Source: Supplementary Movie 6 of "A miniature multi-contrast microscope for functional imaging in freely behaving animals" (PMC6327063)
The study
The authors build a small head-mounted microscope for rodents that combines fluorescence, intrinsic optical signal (haemoglobin absorption) and laser speckle (blood flow) imaging, and test it on the living brain.

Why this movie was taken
It belongs to an experiment following one mouse during recovery from anaesthesia. A female SCID mouse, under ketamine/xylazine, was imaged through a thinned-skull window over the right hemisphere. Images were recorded continuously under blue light (50 ms exposure, about 15 frames per second) during intravenous injection of dextran-FITC (70 kDa), a fluorescent tracer carried in the blood; brighter grey means more fluorescence. Single grayscale panel, contrast normalised for display, played at 1x speed. The microscope's field of view is about 3 × 3 mm. No clock or scale bar is visible in the frames seen; the exact interval between movie frames is not stated (the analysis resampled images to 50 ms).

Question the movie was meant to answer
How does tracer fluorescence change over time across the field of view, and does its timing differ between places?

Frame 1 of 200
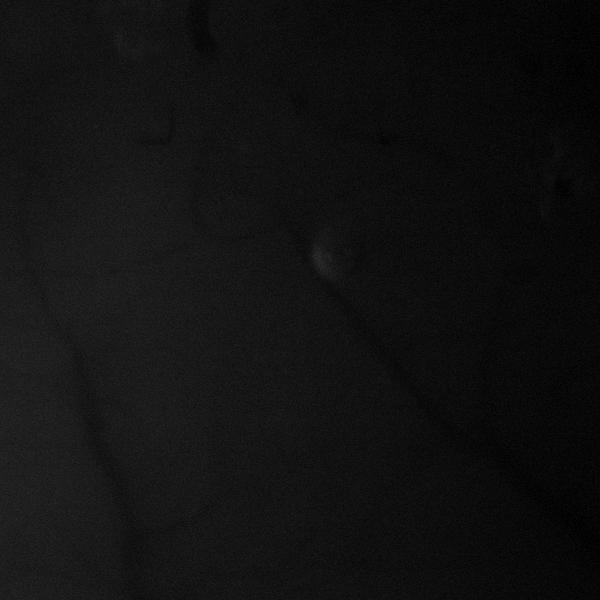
The cortex under the thinned skull is still waiting for the tracer, and its blood shows only by absorption. Pial arteries on the brain surface feed penetrating arterioles and a dense capillary bed, which drains back into surface veins. This loop supplies oxygen and glucose to neurons that store little of either. In other rodent work, blood crosses the loop in roughly a second or a few, and anaesthesia can alter that transit. Dextran-FITC at 70 kDa travels in the plasma and is largely held in the vessels by an intact blood–brain barrier, so its first pass should report when labelled blood reaches each compartment: arteries first, then the capillary-rich parenchyma, then veins.

At this moment no vessel carries detectable tracer. Two long surface vessels, one joined low down by a curved side branch, are darker than the surrounding tissue, probably because haemoglobin absorbs the blue excitation and the emitted light against weak tissue autofluorescence. A fainter dark trunk runs beyond the head of the diagonal vessel. Any blood-filled vessel would look dark now, artery or vein; calibre and the merging branch suggest that the two long ones are veins, but only filling order can test that. The capillary bed is unresolved and contributes to the diffuse background. The rounded glow beside one vessel is already present, so it is probably not arriving tracer, and uneven illumination makes timing safer to compare than raw brightness.

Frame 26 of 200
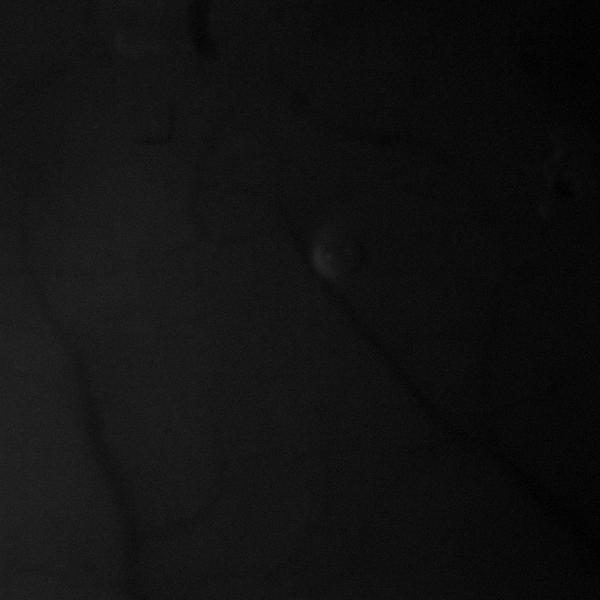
Detectable tracer has still not reached the cortex. The two long surface vessels and the curved branch stay darker than the tissue around them, and small shifts in their contrast are no larger than the variation between neighbouring frames. The blood here therefore still registers by haemoglobin absorption rather than by dextran fluorescence, and the parenchyma, with its unresolved capillaries, shows no rise either.

If the movie keeps roughly the recording rate, this quiet stretch lasts between one and two seconds. Any dextran already injected is probably still upstream, since blood from a systemic vein must pass through the right heart, lungs and left heart before the carotid arteries carry it to the brain. The injection moment is not marked, so this delay cannot be read as a circulation time.

The rounded glow is also unchanged, which fits a pre-existing feature. The steady baseline gives a reference for judging which vessels fill first.

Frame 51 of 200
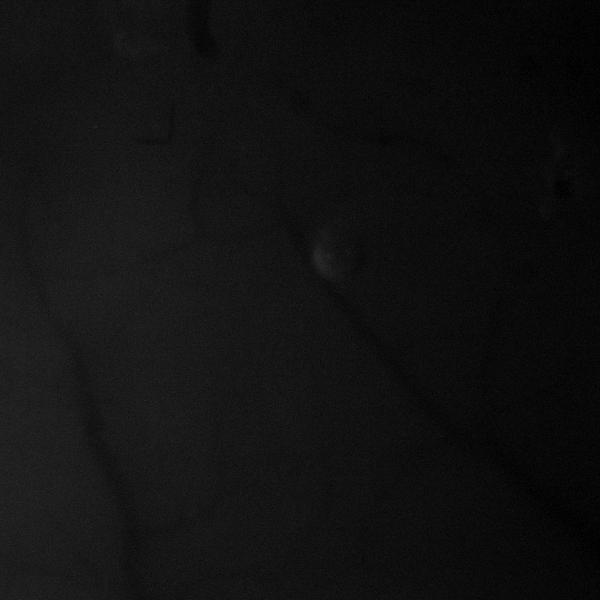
The cortex is still perfused by blood without detectable dextran. Both long surface vessels remain darker than the parenchyma along their visible length, so haemoglobin absorption still dominates their signal, and the tissue between them, with its unresolved capillaries, has not brightened.

The first tracer might not make a vessel glow straight away. Fluorescence from labelled plasma would first offset the absorption by red cells, so a filling vessel could fade into the surrounding tissue before it turns bright. The curved side branch does look fainter now, but its contrast comes and goes between neighbouring frames, so I would not call that arrival.

At roughly the recording rate, the quiet period has now lasted about three seconds. The bolus is probably still upstream or too dilute to detect here. The vessels also keep a similar apparent calibre, giving no sign of a large change in surface blood volume, though small diameter changes would be missed at this contrast.

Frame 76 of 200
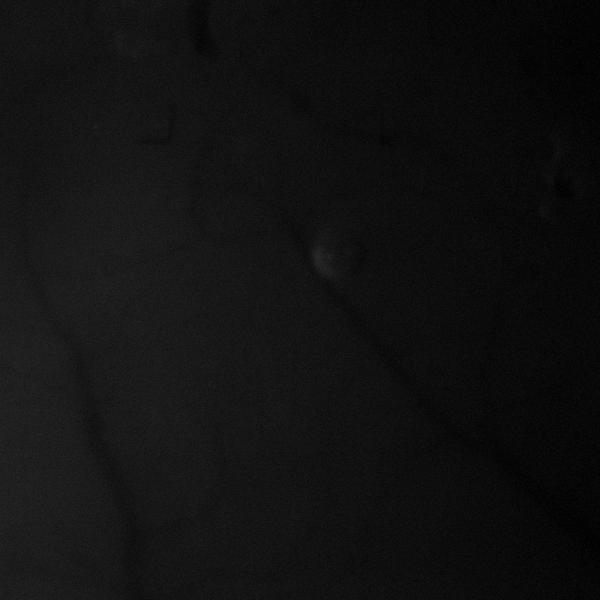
The cortical circulation has not visibly changed: its blood still carries no detectable dextran-FITC. Both long surface vessels stay darker than the parenchyma, and the low curved side branch is discernible again, so its earlier faintness was not plasma tracer beginning to offset haemoglobin absorption.

The fainter trunk beyond the head of the diagonal vessel also keeps its full darkness. If any of these vessels is an artery, labelled plasma entering it should first erase that darkness, and none has lost it. Nor does the parenchyma, with its unresolved capillaries, show a sustained rise. The tracer front has therefore probably not reached this territory, although a very dilute leading edge could go undetected.

At roughly the recording rate, the baseline now spans about five seconds. It also shows no lasting darkening or widening of the large vessels, so a later brightening could be judged against a fairly stable blood background.

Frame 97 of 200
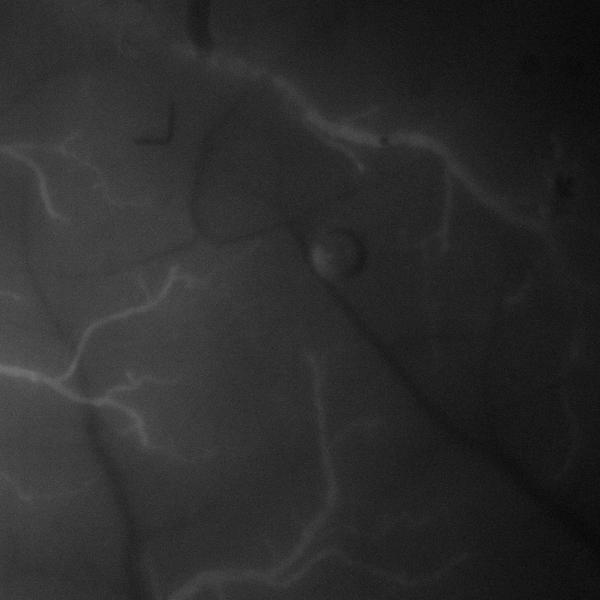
The first labelled plasma has reached the cortex, and the pial arteries are filling. Tracer first shows as lost darkness: the branching artery that crosses the left-hand dark vessel stops being darker than its tissue near frame 80, the upper arterial trunk at about frames 84–87, and the lower tree near frame 87. They turn plainly bright over the next several frames. At roughly the recording rate the front thus takes about 0.4 seconds to reach all three trees. Because this crossing depends on tracer offsetting haemoglobin rather than on illumination, the lag probably reflects different path lengths or flow speeds.

The arteries then brighten quickly through frame 97. Several branches taper and end abruptly, probably where arterioles dive into the cortex. The tissue between them starts to rise near frame 85, consistent with early capillary filling plus light scattered from arteries and out-of-focus vessels.

Both long vessels remain dark, which strongly supports their identity as veins still carrying mostly unlabelled blood. So do the low side branch and, near the head of the diagonal vein, a separate curved vessel with a thin partner. These stand out more because the surrounding tissue has brightened, so this need not mean a change in their haemoglobin.

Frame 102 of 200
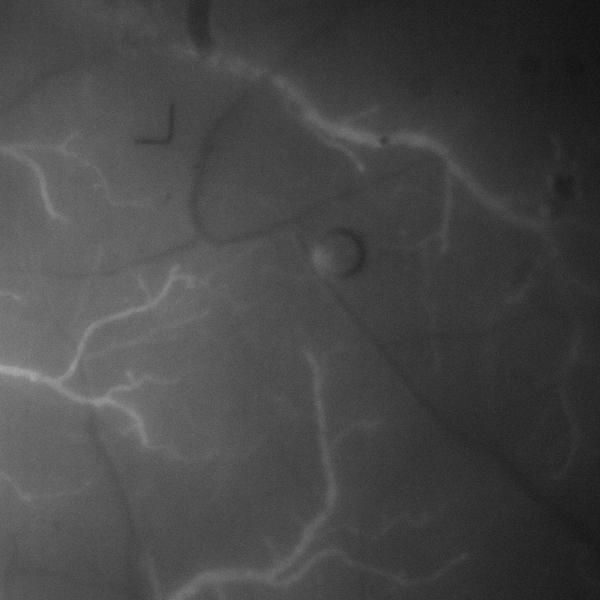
The tracer has moved from the pial arteries into the microcirculation, and the first veins are probably beginning to receive it. The arteries keep brightening, and the parenchyma between them rises strongly, which fits capillaries filling with labelled plasma, although scattered arterial light also contributes.

The left-hand vein loses contrast, its upper segment nearly vanishing into the tissue, and the long diagonal vein fades near its upper end while its remaining dark strip narrows. Incoming dextran is probably offsetting haemoglobin absorption, perhaps streaming along the walls around an unlabelled core. The low curved side branch also loses its darkness, as does a vein on the right. Faint, straight vessels emerge between the left arterial branches around frames 100–102; their late appearance suggests small draining veins.

The separate curved vessel near the head of the diagonal vein and its thin partner stay dark, even clearer against the brighter tissue, so not all late-filling vessels fill together. At roughly the recording rate, these first venous changes follow arterial onset by about 1.5 seconds, compatible with rapid cortical transit.

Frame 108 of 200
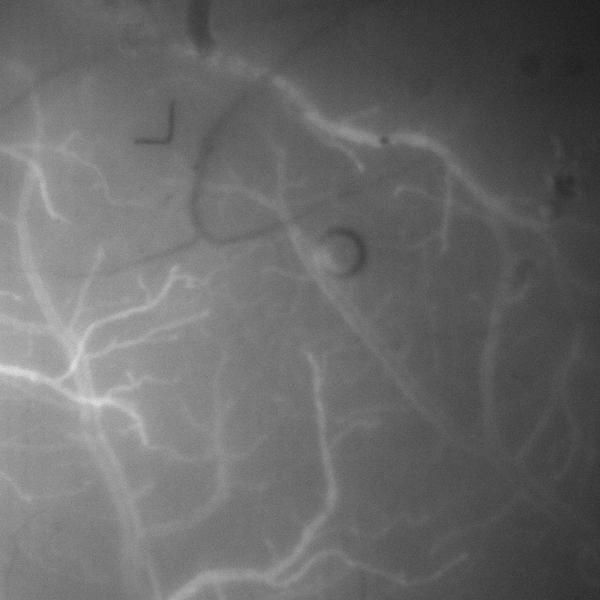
Labelled blood is now draining from the capillaries into the pial veins, so the venous phase is under way while the arteries stay bright. The left-hand vein changes from dark to bright: first thin bright streams flank a dark core, then dextran fills most of its width by frame 108. The diagonal vein passes through the same two-stream stage. This supports laminar flow, with early tributary streams probably hugging the wall while unlabelled blood from more distant tissue holds the centre.

The diagonal vein brightens from its upper end toward the lower right, and its tributaries converge the same way, indicating flow in that direction. The wide vein on the right, the low curved side branch and branching veins between the arteries are now bright too. Judged by the moment each vessel stops being darker than its tissue, veins (frames 101–108) trail arteries (frames 81–87) by about 1.4 seconds at roughly the recording rate.

The separate curved vessel and the thin partner it joins remain dark, and the diagonal vein's tributaries now appear to pass across their course. They may therefore be slower, overlying dural vessels rather than part of this cortical drainage, although late-filling pial veins remain possible.

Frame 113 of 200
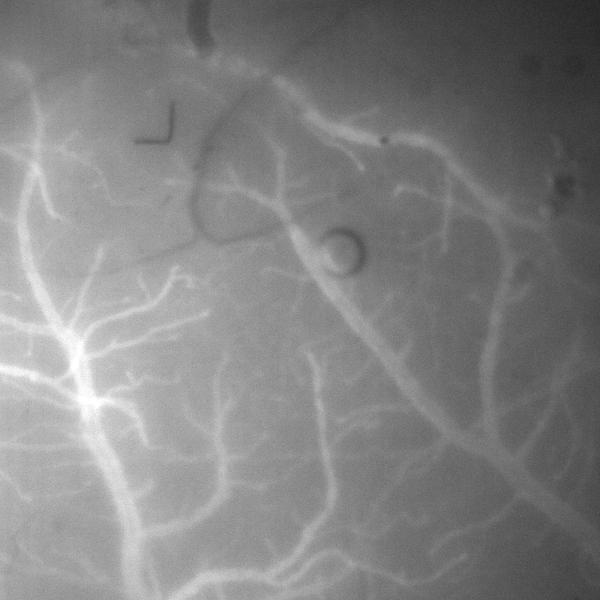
The cortex is moving from arterial to venous dominance as labelled plasma leaves the capillary bed in quantity. The left-hand vein brightens along its whole visible length and now rivals the arteries crossing it, while the diagonal vein fills across most of its width and down to its lower-right end. The right-hand vein and finer tributaries also sharpen where they join these trunks, confirming convergent drainage.

The arteries have largely stopped gaining. The upper trunk's contrast peaks near frame 110, and fine upper-left branches lose contrast against the tissue, so arterial inflow is probably near or past its peak. Venous brightness need not mean more concentrated dextran: a wider vessel holds more fluorescent plasma in depth, and overlapping vessels add their light.

At roughly the recording rate, this is about 2.2 seconds after arterial onset. The left-hand vein looks brighter than the diagonal one, but it lies in better-lit tissue; both gain half of their present contrast at nearly the same time, around frames 109–110, so their territories probably have similar transit times. The separate curved vessel remains dark and overlies the diagonal vein's tributaries as a shadow, but its thin partner is fading into the tissue, perhaps through late filling or added light from below.

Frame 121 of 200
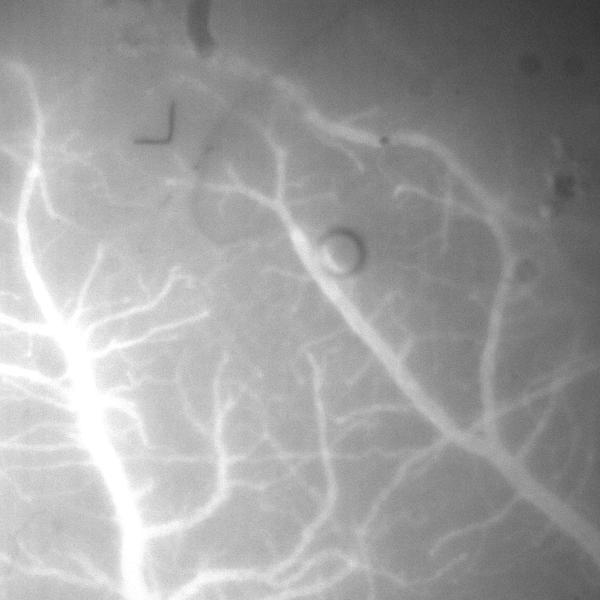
The cortex is now in full venous phase: labelled plasma leaving the capillaries keeps raising the veins while the arteries lose contrast. The left-hand vein outshines the arteries crossing it, while the diagonal vein gains along its length. The apparent widening of the left-hand vein is mostly display saturation and scattered glow, so it does not show dilation.

The upper arterial trunk loses contrast, especially near its upper end, and fine arterial branches fade into the brighter parenchyma. Arterial tracer has probably passed its peak, though the rising background alone could contribute.

Slower drainage routes now emerge. A branch meeting the diagonal vein from below, another reaching it from the right, and thin straight vessels running between the two venous territories all sharpen. At roughly the recording rate, this is about 2.7 seconds after arterial onset.

The separate curved vessel is nearly lost against the tissue and its thin partner has vanished. Dextran is probably offsetting haemoglobin absorption there at last, which fits late-filling dural vessels or slow pial veins.

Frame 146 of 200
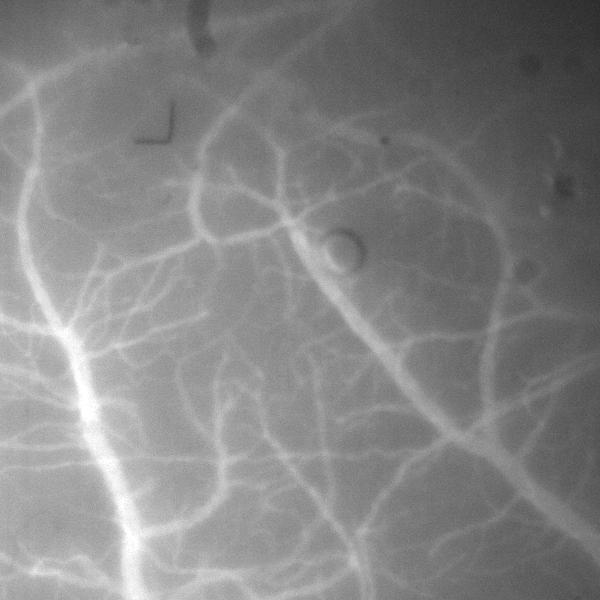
The bolus is washing out of the cortex while a slower vascular layer fills over it. Parenchymal fluorescence peaks near frame 125 and then falls, and arterial branches fade strongly, as less concentrated plasma replaces the bolus in the microcirculation. The left-hand vein dims too and looks slimmer, mainly because its saturated glow recedes, so this does not show constriction. Both pial veins still stand out because they drain blood that crossed the tissue earlier.

The separate curved vessel and its thin partner reverse contrast between about frames 121 and 127, then stand out steadily more against the darkening cortex. That is about three seconds after arterial onset at roughly the recording rate, or some 20 frames behind the pial veins. The partner's arms turn bright a few frames before the wider curved vessel they join, which fits blood converging into it as into a vein, although a wider vessel also needs more tracer to overcome its haemoglobin. They cross the diagonal vein's upper end and extend beyond it without following its tributary pattern, strengthening the dural interpretation; a slow or separate supply could explain the delay. A broad vessel at the upper left joins the same late group, clearly bright by about frame 131.

Another late vessel now runs between the two venous territories toward the lower edge, probably a slower drainage route. The parenchymal decline argues against substantial dextran leakage, but cannot exclude a small amount.

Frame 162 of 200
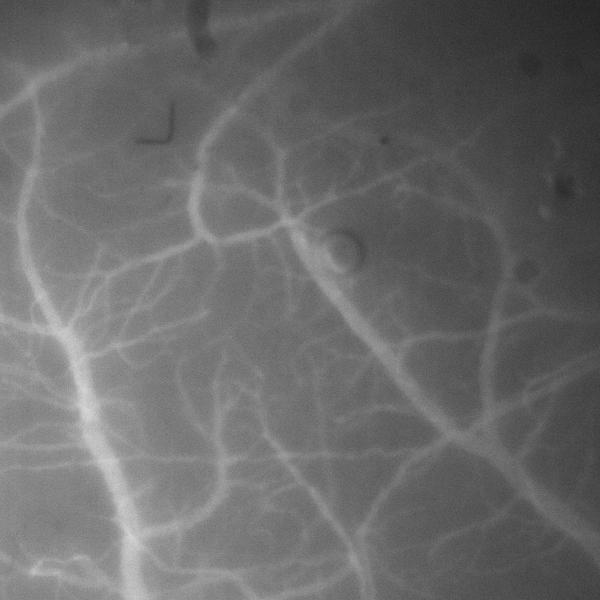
The cortex keeps washing out, in the order in which its compartments filled. Arterial branches clear most: since frame 146 their contrast over the tissue has fallen by about 40–50%, while the pial veins have lost roughly a quarter and the late vessels almost nothing. The ascending branch of the lower artery, between the venous territories, nearly disappears, and the upper arterial trunk fades to a faint arch. The right-hand vein and the straight vessels crossing between the territories remain visible, as expected for drainage that still receives tracer from slower capillary paths.

The left-hand and diagonal veins lose the same share of their signal, so the steeper dimming of the left-hand one only reflects its greater brightness. The parenchyma darkens in step with them. The separate curved vessel, its partner and the broad upper-left vessel stand out further along their length, because they hold late tracer over a darkening cortex.

At roughly the recording rate, this is about 5.5 seconds after arterial onset. No second arterial rise appears, but vessels still exceed tissue brightness, indicating residual dextran in circulating plasma.

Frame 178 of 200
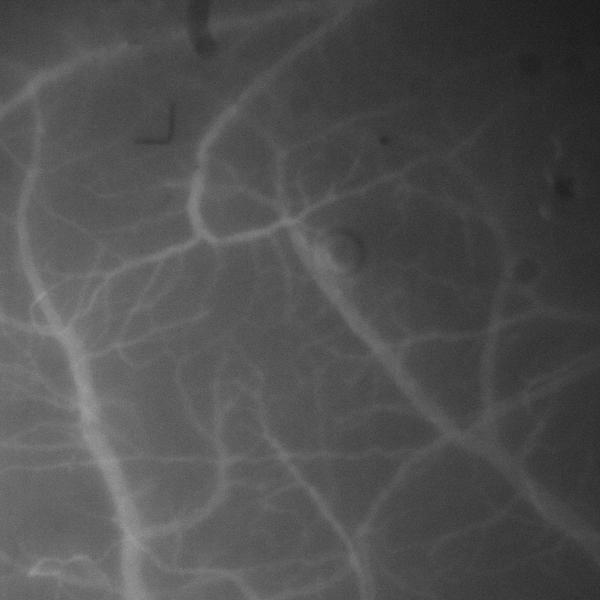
The cortical circulation continues to clear its first pass, so what remains is increasingly the slow, overlying vessels. The left-hand vein, the diagonal vein and the right-hand tributaries each lose about a third of their contrast over the tissue since frame 162, as progressively more dilute plasma leaves the capillaries. The parenchyma falls with them, still giving no sign of substantial dextran leakage. The decline is gradual, as expected for the bolus tail, with no visible recirculation peak about 6.5 seconds after arterial onset at roughly the recording rate.

The separate curved vessel and its thin partner lose only about a tenth, and now rival or exceed the pial veins in contrast. Where the partner reaches the left-hand vein it splits into fine branches, one of which forms a loop over the vein. Its continuation toward the upper right also outlasts the fading arterial arch there. Crossing both venous territories while keeping its own timing fits a separate dural bed, though one fine branch ends at the vein's margin, so a small connection cannot be excluded. The late vessel leading to the lower edge loses about a fifth, between the two groups, so it may be either slow cortical drainage or dural.

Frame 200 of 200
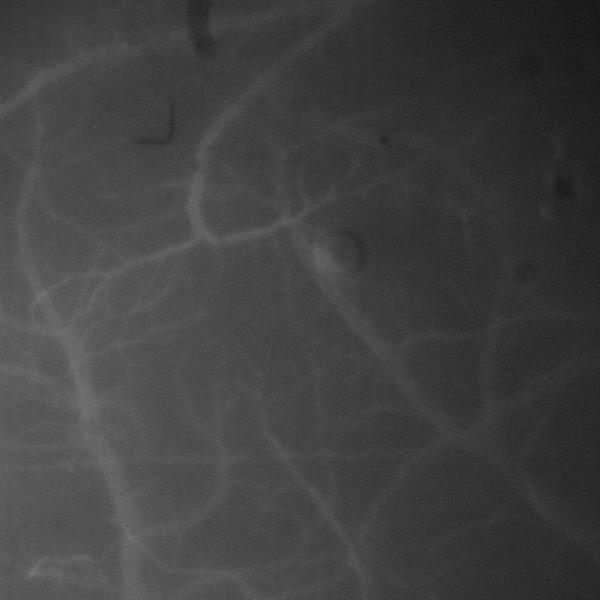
The cortical circulation is nearing the end of its first pass: the late, probably dural vessels dominate, and the arteries have stopped clearing. Both pial veins fade toward the tissue, losing more than half of their contrast since frame 178 as capillaries deliver more dilute plasma. The separate curved vessel, its partner and the broad upper-left vessel also dim, but only by about a quarter to a third, so these late-filling vessels are clearing late too. The partner's loop crosses the fading left-hand vein more distinctly, supporting an overlying position. The vessel to the lower edge also outlasts the diagonal vein, though its layer remains uncertain.

The upper trunk and left-hand arteries, which had been fading against the tissue until about frame 180, now regain a little contrast. Their brightness levels off while tissue and veins keep falling, so arterial plasma has reached a nearly steady dextran level, perhaps as recirculated tracer begins to return. The change is too small to show a separate second peak, and a falling background could itself unmask them.

About eight seconds after arterial onset at roughly the recording rate, the veins remain brighter than tissue rather than dark as at baseline, so dextran persists in plasma. Overall, timing separates arteries, capillary-rich tissue, pial veins and a slower, probably dural bed.

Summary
Cortical blood runs from pial arteries through penetrating arterioles and capillaries into pial veins, and dextran-FITC in the plasma reports its passage. Times assume about 15 frames per second. For about 5 seconds the blood carried no detectable tracer and surface vessels stayed dark, probably through haemoglobin absorption. Arteries lost that darkness from about frame 80, the three arterial trees following within about 0.4 seconds, and brightened quickly to frame 97. The tissue between them began to rise near frame 85, as capillaries filled and arterial light scattered, and peaked near frame 125. Pial veins stopped being darker than the tissue at frames 101–108, about 1.4 seconds after the arteries did the same, and dominated by frame 121 as arteries faded. A separate set of vessels turned bright only at about frames 121–127, about 3 seconds after arterial onset. Arteries then cleared fastest, pial veins more slowly, and this late set slowest. At the end, about 8 seconds after onset, veins remained brighter than tissue and arteries had regained slight contrast, so residual dextran was still circulating and may have begun to recirculate. There was no clear second peak and no sign of substantial leakage.

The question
The movie clearly answers that fluorescence rises and falls at different times in different places. Frame 76 gives the baseline. By frame 108 arteries are bright, pial veins are filling and the late curved vessel crossing the diagonal vein's tributaries is still dark. By frame 146 veins dominate, arteries have faded and that curved vessel is bright. By frame 200 it outlasts the pial veins. Clearance follows the same order: between frames 146 and 162 arterial contrast falls by about 40–50%, venous contrast by about a quarter, and the late vessels hardly change. Within a class, the arterial trees differ by a few tenths of a second, whereas the left-hand and diagonal veins fill and clear almost together; the left-hand one is only brighter. Absolute delays are only partly answered, because injection time and exact frame interval are unstated, and saturation and uneven light blur peak times.

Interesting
First, the late curved vessel and its partner cross pial veins, shadow the tributaries beneath them while unlabelled, and keep their own timing. The partner's arms turn bright a few frames before the wider vessel they join, as converging venous flow would. They are probably dural veins, since meningeal arteries should fill early; I am fairly confident of the separate bed, less of its layer, because one fine branch ends at the left-hand vein's margin. Depth-resolved two-photon imaging would test this.

Second, labelled streams flank an unlabelled core in the left-hand and diagonal veins between about frames 103 and 108. This probably reflects laminar flow from tributaries with different transit times; I am fairly confident. Faster line scans across the vein could trace each stream to its tributary.

Third, the vessel leading to the lower edge fills late and clears at an intermediate rate, yet a branch appears to link it to the diagonal vein. It could be a slow collateral or merely an overlap; I am unsure. Depth imaging and red-cell tracking would distinguish these.

